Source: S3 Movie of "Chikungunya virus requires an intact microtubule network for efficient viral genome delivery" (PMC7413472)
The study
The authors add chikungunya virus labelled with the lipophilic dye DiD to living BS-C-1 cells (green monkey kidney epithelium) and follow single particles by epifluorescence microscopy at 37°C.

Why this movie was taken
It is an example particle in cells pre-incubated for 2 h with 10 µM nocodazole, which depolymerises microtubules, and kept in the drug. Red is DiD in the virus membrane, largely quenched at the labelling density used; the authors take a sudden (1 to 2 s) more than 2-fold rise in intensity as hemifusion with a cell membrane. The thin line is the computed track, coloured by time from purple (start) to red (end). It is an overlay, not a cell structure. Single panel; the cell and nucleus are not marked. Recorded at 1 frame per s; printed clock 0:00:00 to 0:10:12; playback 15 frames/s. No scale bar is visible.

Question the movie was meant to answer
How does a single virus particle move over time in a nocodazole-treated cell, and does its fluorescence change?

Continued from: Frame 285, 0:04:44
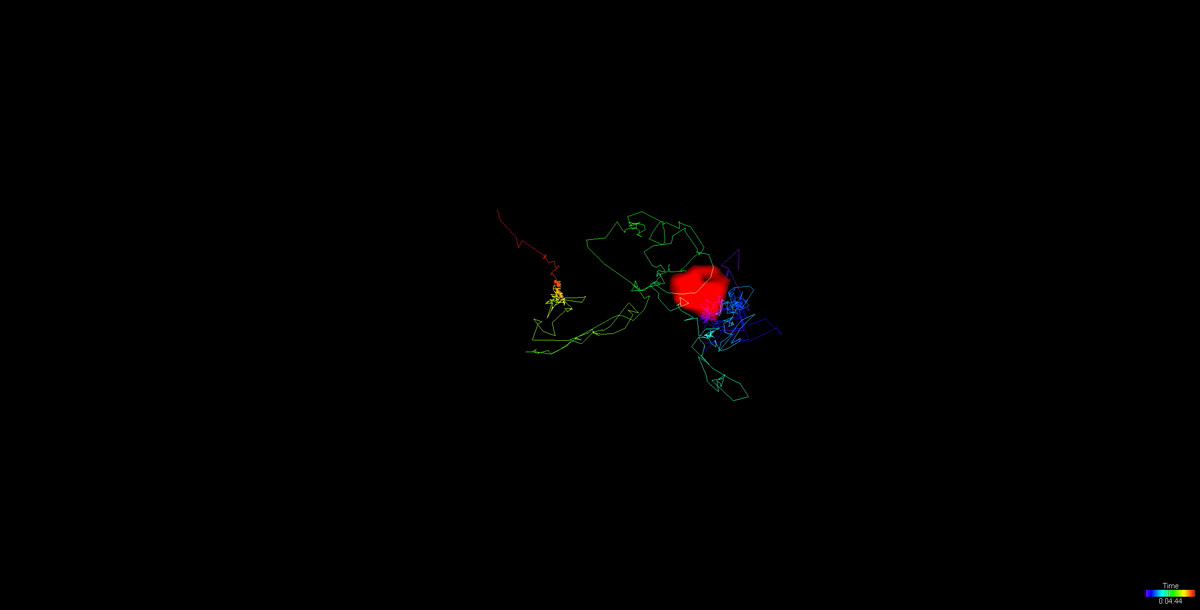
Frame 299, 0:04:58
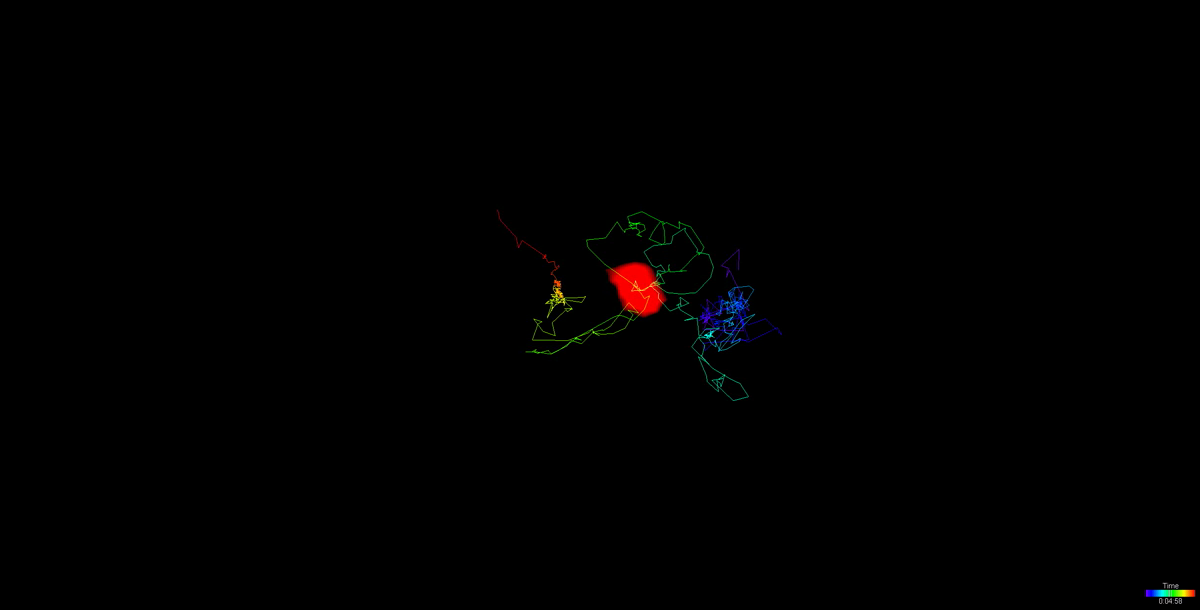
The virion, or the vesicle carrying it, carries on from the arc in a fairly steady direction, then slows and is nearly held in place. It moves away from the early knot by a little over one blurred width in 14 s. The start is slow, the fastest part falls between 4:46 and 4:48, and there is almost no net movement after 4:56. It now lies over a small tangle of track where several loops meet, so it probably lingers here briefly.

The sustained heading keeps guided movement plausible, such as a short motor run on a surviving microtubule or an actin-driven push, ending in detachment or capture by cortical actin. However, the loop comes back close to slightly earlier track, which a single filament would not easily produce; chance diffusion or local flow could.

DiD dims unevenly at 4:48, during the fastest movement, and then regains its former extent. There is no sustained rise to suggest hemifusion, within the limits of saturation.

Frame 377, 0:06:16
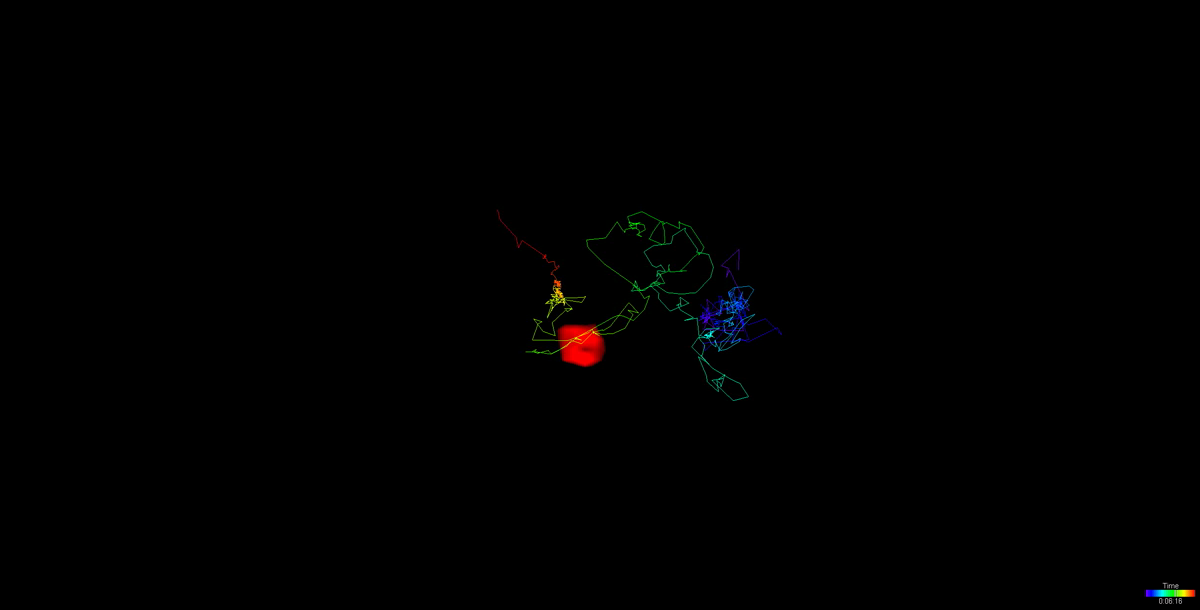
The virion, or the vesicle carrying it, makes a second wide loop, is held for about 24 s, and then runs fast, away from the early knot. From the small tangle it circles out to the far side of the looping track by 5:20 and round to another tangle by 5:36, in the opposite sense to its earlier arc. It stays over that tangle until 6:00. It then swings round and is back at the small tangle by 6:06, covering about one blurred width in the last 2 s. From 6:08 to 6:16 it runs about one and a half widths along the long, closely doubled stretch of track.

A hold followed by the fastest travel so far fits capture, probably by cortical actin or a membrane contact, and then release. The doubled stretch suggests a shared path, which makes motor transport on a nocodazole-resistant microtubule, or movement along an actin bundle, more plausible. Going round one region in both senses is harder to explain with a single polar filament; local flow or weakly confined diffusion is not excluded.

DiD almost vanishes at 5:20, near the place where it dimmed in the earlier arc, and recovers by 5:36; it dims again near the small tangle at 6:06 to 6:14. Dimming tied to place fits a path that leaves the focal plane there. The recoveries do not exceed earlier extents, so they are not convincing hemifusion.

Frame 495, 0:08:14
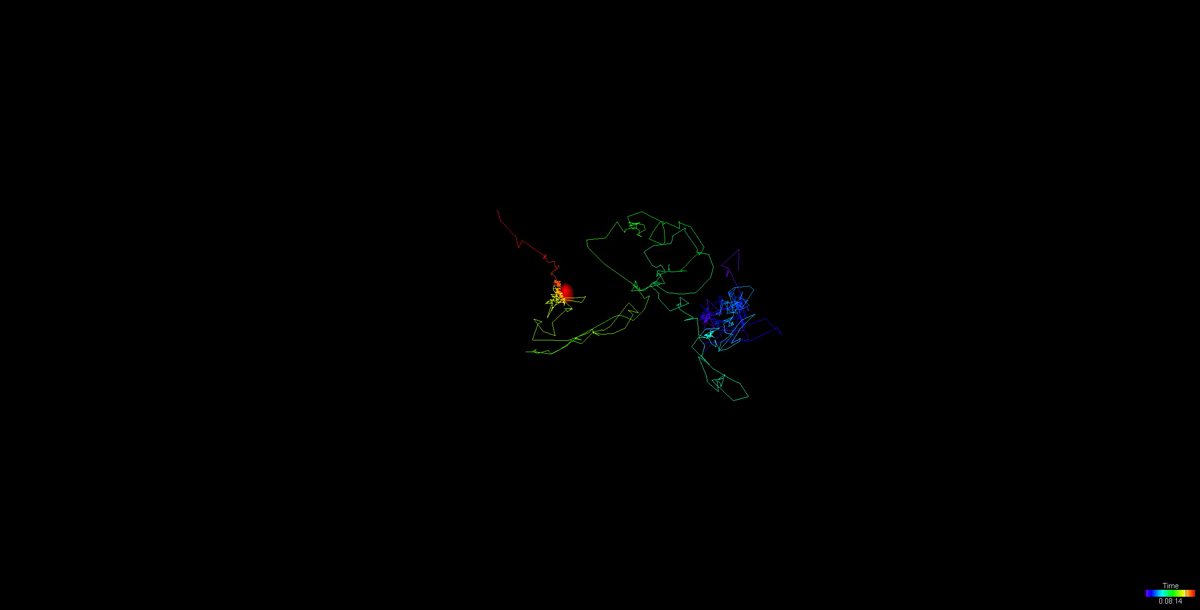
The virion, or its carrier, shuttles along one corridor, reaches the late knot, and then loses almost all its DiD signal within 2 s. It runs on to the far end by 6:20 and pauses there until 6:26. It comes back almost two blurred widths in a nearly straight 10 s run by 6:36, turns outward again, hovers midway until 6:50 and dashes outward by about one width by 6:52. By 7:00 it is at the late knot, where it remains close by at 8:14.

Reusing one corridor in both directions strengthens the case for a shared path. Opposing dynein and kinesin pulls on a nocodazole-resistant microtubule would fit, although flow or diffusion along a narrow channel could do it too. DiD is larger at the far end on both visits and smaller at the near end, as expected if the corridor tilts through the focal plane. The large signal at 6:52 to 6:56 therefore only repeats the 6:20 level and is not a good hemifusion candidate.

At 7:08 DiD is still large and saturated; at 7:10 only a speck is left, displaced by most of a width. It then stays near background, often undetectable, returning small by 8:14. Gradual bleaching cannot be this sudden. A quick axial move or focus shift is likelier, or the track may have passed from a bright particle to a faint neighbour. Disappearance alone does not mean the virion was degraded.

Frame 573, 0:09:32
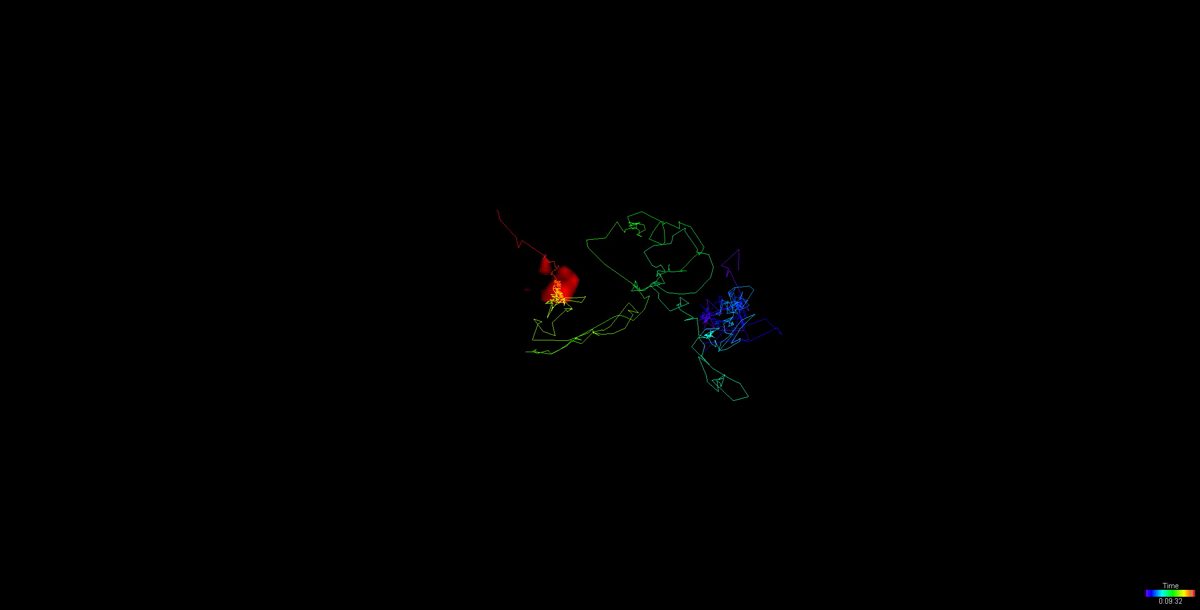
The virion, or its carrier, stays in its third hold for these 78 s, as the late knot of track suggested. Whenever DiD is detectable, it lies over or beside that knot, with at most a slight shift toward the knot's exit end by 9:20. Anchoring by cortical actin, a membrane contact or crowded cytoplasm would fit, and with few microtubules a motor may seldom pull it free. With a signal this weak, some of the knot's fine jitter may be localization error.

DiD spreads irregularly at 8:28, almost vanishes at 8:40, returns in fragments at 8:52, is lost again at 9:06, is compact at 9:20 and is broad and lobed at 9:32. Beneath these swings it grows slowly: near-blank moments become rarer and the typical extent rises, while staying well below its level before the loss. Hemifusion should give a sudden, lasting rise, so this pattern more likely reflects a faint particle near background, drifting slowly back toward focus. The patches are not evidence that the virion or its vesicle has split. Whether the 9:32 expansion lasts cannot be judged yet.

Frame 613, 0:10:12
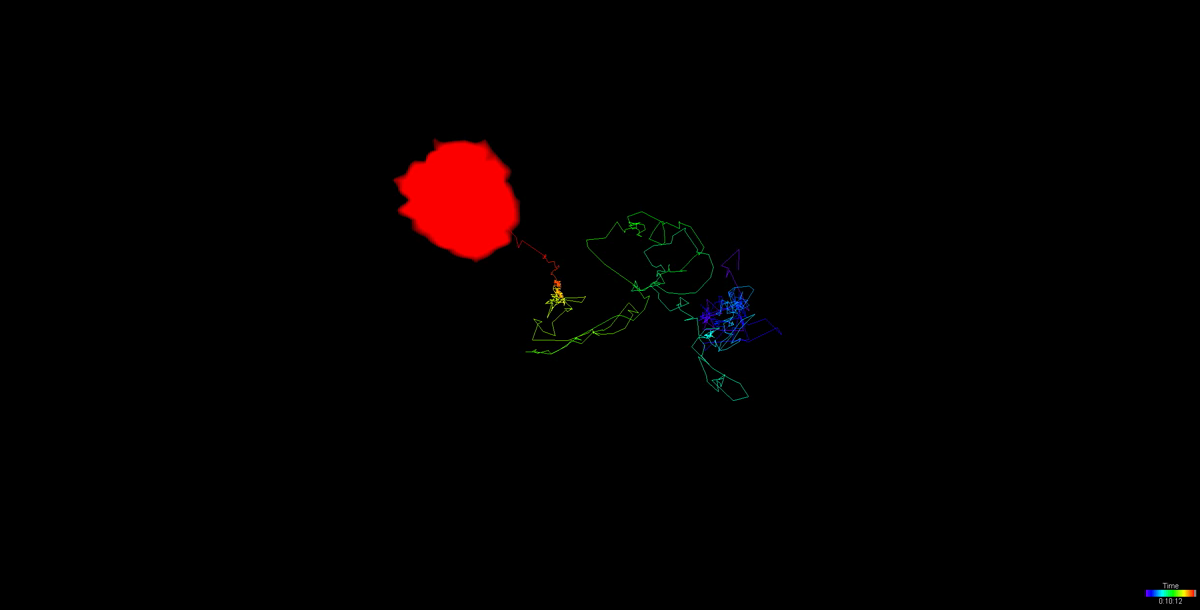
The virion, or its carrier, leaves its third hold, runs off in one direction and then brightens abruptly, as expected for hemifusion. It creeps out of the knot until 10:04, then travels three times as far in the last 8 s as in the previous 32 s, keeping roughly the same heading. Release from actin or a membrane contact, then a push or short run on a surviving microtubule, would fit; local flow or diffusion remains possible.

DiD recovers unevenly during the creep and by 10:08 is back to about its extent before the loss. Between 10:08 and 10:10 its area jumps almost fivefold, to about four times the starting area and over three times any earlier maximum, and it is nearly as large at 10:12. This meets the study's criterion of a sudden rise of more than twofold, and is what E1 would produce if endosomal acid had driven it to merge the membranes, letting viral dye dequench. Refocusing alone is unlikely, because the particle was never nearly so bright when in focus before.

The exact fold rise is hidden by saturation, and only 2 s of persistence is recorded. The bright signal is centred a little beyond the track's end, about one more step along the same heading, so it is probably the same particle, but a brighter neighbour cannot be ruled out. Hemifusion would not by itself show that the genome reached the cytosol, and which membrane was involved is not marked.

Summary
From other work, chikungunya virions bind the cell surface, enter by endocytosis, usually through clathrin although clathrin silencing left infection intact in some cells [PMC3265296], and fuse when endosomal acid triggers E1, which lets quenched DiD spread and brighten. Nocodazole removes most of the microtubules along which endosomes are normally hauled.

Here the virion, or the vesicle carrying it, alternates between holds and excursions. It jitters in one patch from 0:10 to 0:40, with a brief hop at 0:36, escapes by 0:46, returns by 0:56, and stays near that region until about 4:00, probably loosely confined by actin or a receptor-rich patch. It then breaks out by 4:18, sweeps round an arc (4:34 to 4:44), pauses near 4:58, loops again in the opposite sense, is held from 5:36 to 6:00, and runs both ways along one corridor until about 7:00. Between 7:08 and 7:10 DiD almost disappears, and it stays faint through a late hold while slowly recovering. The particle leaves after 10:04 on one heading, and between 10:08 and 10:10 DiD jumps almost fivefold in area. Whether the virion is internalised cannot be seen.

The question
The movie largely answers it. The particle remains mobile in nocodazole, with confined jitter, hops and returns (to 3:56), and a few directed stretches of about 1.5 to 2 blurred widths in 10 s (3:56 to 4:06, 6:06 to 6:16, 6:26 to 6:36), most of them later reversed or ended by a hold. The study's example of fast-directed movement (S1 Movie), captioned without nocodazole, instead makes one long run without turning back before it brightens. One particle each, with unknown scale, cannot credit that difference to the drug.

Fluorescence does change. Most fluctuations are reversible and some recur at the same places, as focus would cause. The last rise is different: it occurs within 2 s, exceeds every earlier level more than threefold in area, and is still present 2 s later when the movie ends. It meets the authors' criterion for hemifusion, and the study's other three example movies end with a similar jump. So hemifusion probably still occurs with most microtubules gone, although saturation hides the true fold rise and a brighter neighbour is not fully excluded.

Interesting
1. The particle reuses one corridor in both directions (about 6:08 to 6:52). Opposing motors on a nocodazole-resistant microtubule could do this, as could an actin bundle or a narrow channel. Confidence that the path is shared is moderate; confidence in the mechanism is low. Labelled tubulin and actin, cold plus nocodazole, or dynein inhibition would test it.

2. The particle repeatedly returns to the early patch (before 0:56, near 3:32), suggesting corrals or receptor clusters. Confidence in the returns is fairly high, in the cause low. Labelled clathrin, Rab5 and actin, with latrunculin treatment, would separate surface traps from endosomal holds.

3. DiD is lost within 2 s at 7:10, creeps back over about three minutes, and flares at 10:10 during a directed run. The loss is too sudden for gradual bleaching; axial movement is likeliest, and a tracker switch to a fainter particle is possible, so the particle that flares may not be the one followed at the start. A similar sudden loss occurs in S1 Movie. Confidence that the flare is hemifusion is fairly high; confidence in particle identity across 7:10 is moderate. Unsaturated three-dimensional imaging, with and without bafilomycin or a fusion-blocking antibody, would test both.

